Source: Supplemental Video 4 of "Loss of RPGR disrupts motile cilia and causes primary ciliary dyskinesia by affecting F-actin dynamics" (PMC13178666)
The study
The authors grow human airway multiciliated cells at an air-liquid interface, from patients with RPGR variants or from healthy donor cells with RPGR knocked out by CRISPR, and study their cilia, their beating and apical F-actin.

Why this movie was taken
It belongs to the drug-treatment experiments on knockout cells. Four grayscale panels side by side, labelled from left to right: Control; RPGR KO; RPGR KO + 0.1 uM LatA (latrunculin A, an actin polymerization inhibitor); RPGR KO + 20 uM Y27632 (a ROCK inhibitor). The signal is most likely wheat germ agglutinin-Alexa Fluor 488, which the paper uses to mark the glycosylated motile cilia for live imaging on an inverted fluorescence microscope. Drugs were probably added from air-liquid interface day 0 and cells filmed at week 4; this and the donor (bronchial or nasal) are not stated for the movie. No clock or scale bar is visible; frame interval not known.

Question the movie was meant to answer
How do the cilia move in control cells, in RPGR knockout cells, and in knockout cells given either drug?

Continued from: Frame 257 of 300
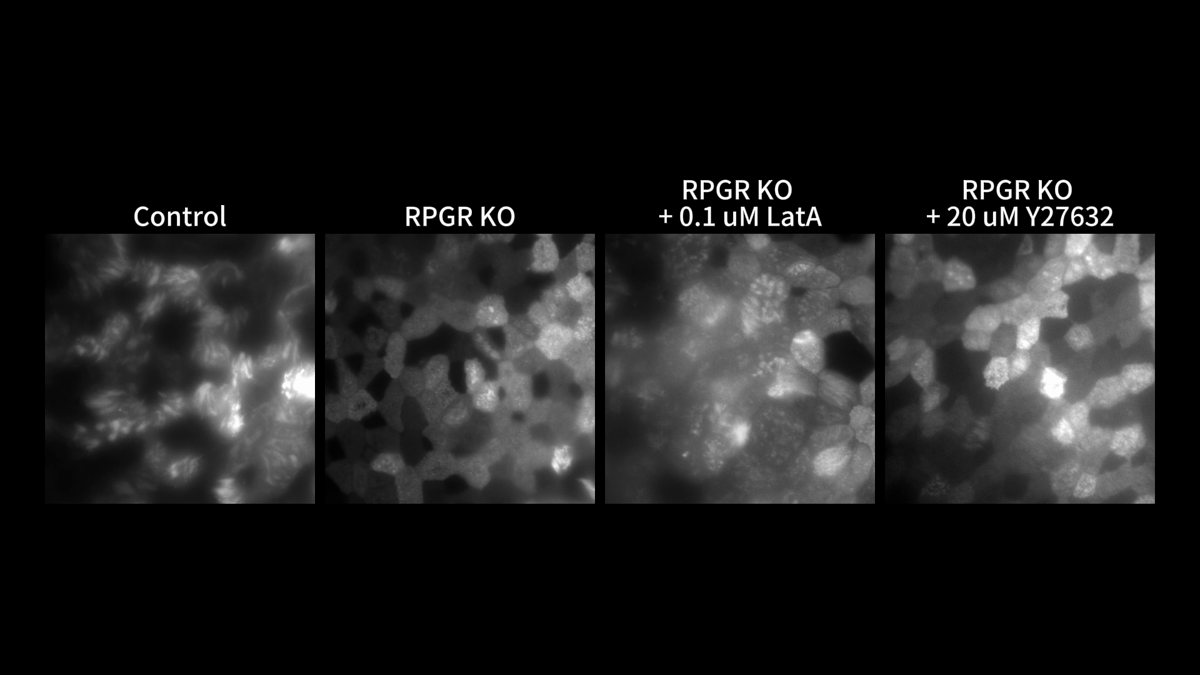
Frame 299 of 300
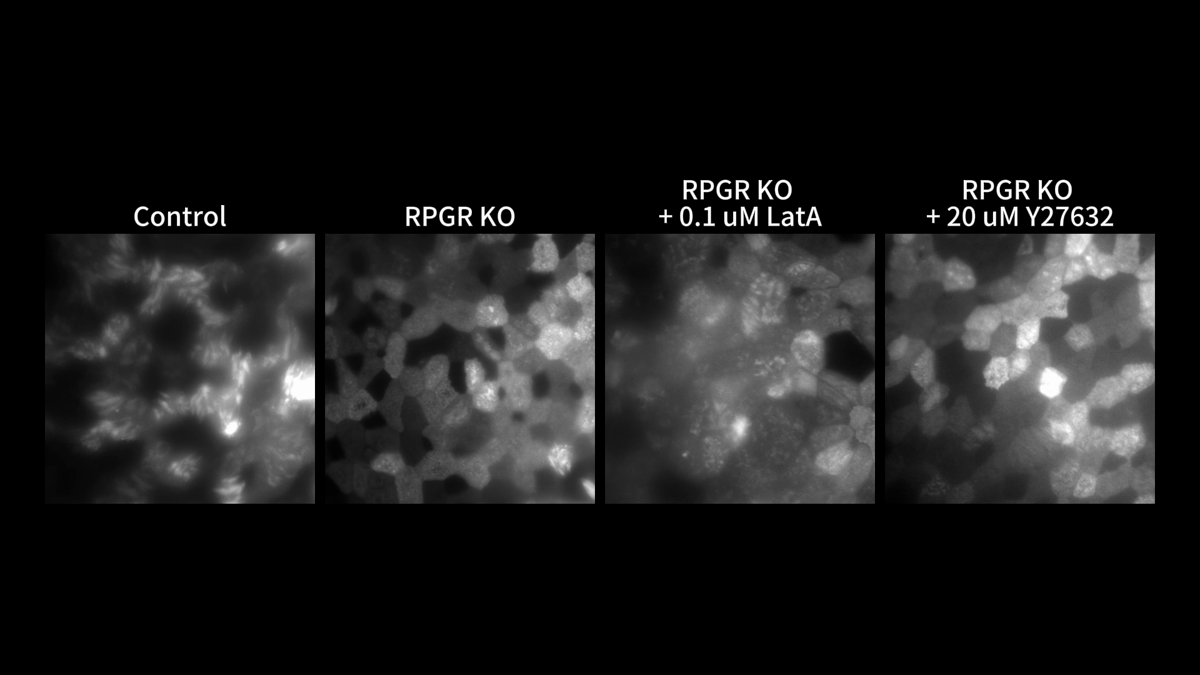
The cilia end the recording as they began: dynein still drives strokes in the same cells, on an epithelium whose borders have not moved. In LatA-treated knockout cells, the fan beside the unlabelled cell opens from a blunt tuft and closes to nearly the same shape, and the sparse clumps nearby regroup in place. The more distant brush of rods is compact near one blunt phase and longer at the next, which again argues against field-wide synchrony.

Regular motion covers about 70% of the control field, 6% of the untreated knockout, 26% with LatA and 13% with Y27632. LatA therefore shows the clearer, though partial, recovery here, and ROCK inhibition at most a smaller one. In other work on human and frog multiciliated cells, an apical actin network is needed to anchor basal bodies (PMC4595761), so a benefit from LatA would suggest that knockout cells carry too much polymer rather than that actin is dispensable. Less of it may have let more basal bodies dock or cilia lengthen, but this movie shows neither actin nor basal bodies. Single fields, focal differences and the unknown frame interval leave cilia number, beat frequency and mucus transport unresolved.

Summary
Airway multiciliated cells dock basal bodies in an apical actin meshwork and grow motile cilia that axonemal dynein bends to move mucus. All four cultures behave as steady states from frame 1 to 299: the same cells move over fixed borders, as expected if weeks of culture set the differences. Control cells redraw long ciliary tufts across most of the field throughout. Untreated knockout cells show mostly grainy, static apical faces; one edge cell makes conspicuous strokes (frames 6, 59, 209, 299), and about five others, mostly dim or cut by the field's edge, move more weakly. LatA-treated knockout cells carry long bundles, rods and clumps that swing in at least a dozen cells. The fan beside the unlabelled cell cycles about every 6.5 movie frames with constant stroke to the end. With Y27632, about ten cells move, most with small strokes, one alternating between stripes and a compact patch. Every third frame is a repeat and the frame interval is unknown, so true beat frequency is unknown.

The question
The movie answers partly. Regular motion covers about 70% of the control field, 6% of the knockout, 26% with LatA and 13% with Y27632. Knockout cells rarely move cilia, but those that do show that losing RPGR does not abolish motion. LatA gives the clearer partial recovery: the fan is open at frame 6, blunt at frame 8, and keeps the same rhythm to frame 299. Y27632 gives a smaller apparent gain, confined to scattered cells. Median cycles last about 10 movie frames in control, 12.5 in knockout, 8 with LatA and 6 with Y27632, so moving cilia in the treated cells are not slower than control if all panels share one frame rate, which is not stated. The paper's companion bead recording agrees that recovery is partial: beads stream over control, hardly move over knockout, and creep over either treated culture. Single fields, differing focus and unconfirmed label prevent firm conclusions about ciliary number, frequency or mechanism.

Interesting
1. A few knockout cells beat while neighbours look static. Editing may be incomplete, or cells may differ in how they compensate. The patchiness is clear; its cause is a guess. The paper's replicate recordings point to variation between cultures as well: motion covers about 2%, 14% and 57% of three knockout fields, against 71% or more in their controls. Staining filmed cells for RPGR, acetylated tubulin and basal bodies would separate missing protein, missing cilia and immotile cilia.

2. The LatA-treated fan and the streaks over the adjoining cell share one period and hold a fixed lag to the end, while the brush (about 8.5 frames per cycle), low tuft (7.4) and large tuft (8) each keep their own. Coupling is therefore local at most, through fluid or contact, though overlapping cilia from one cell could look the same. Confidence is high for the pattern and low for the mechanism. High-speed imaging with phase maps, repeated in more viscous medium, would test it.

3. Ciliary beat axes point in different directions across the LatA-treated field, but they do so in this control field too, so poor alignment cannot be blamed on knockout or drug. Sparse coverage may limit transport as much as polarity: the few beating cells are scattered, and each runs at its own rate. Confidence is low. Basal-foot orientation with bead tracking over the same cells, compared with control, would separate the two.

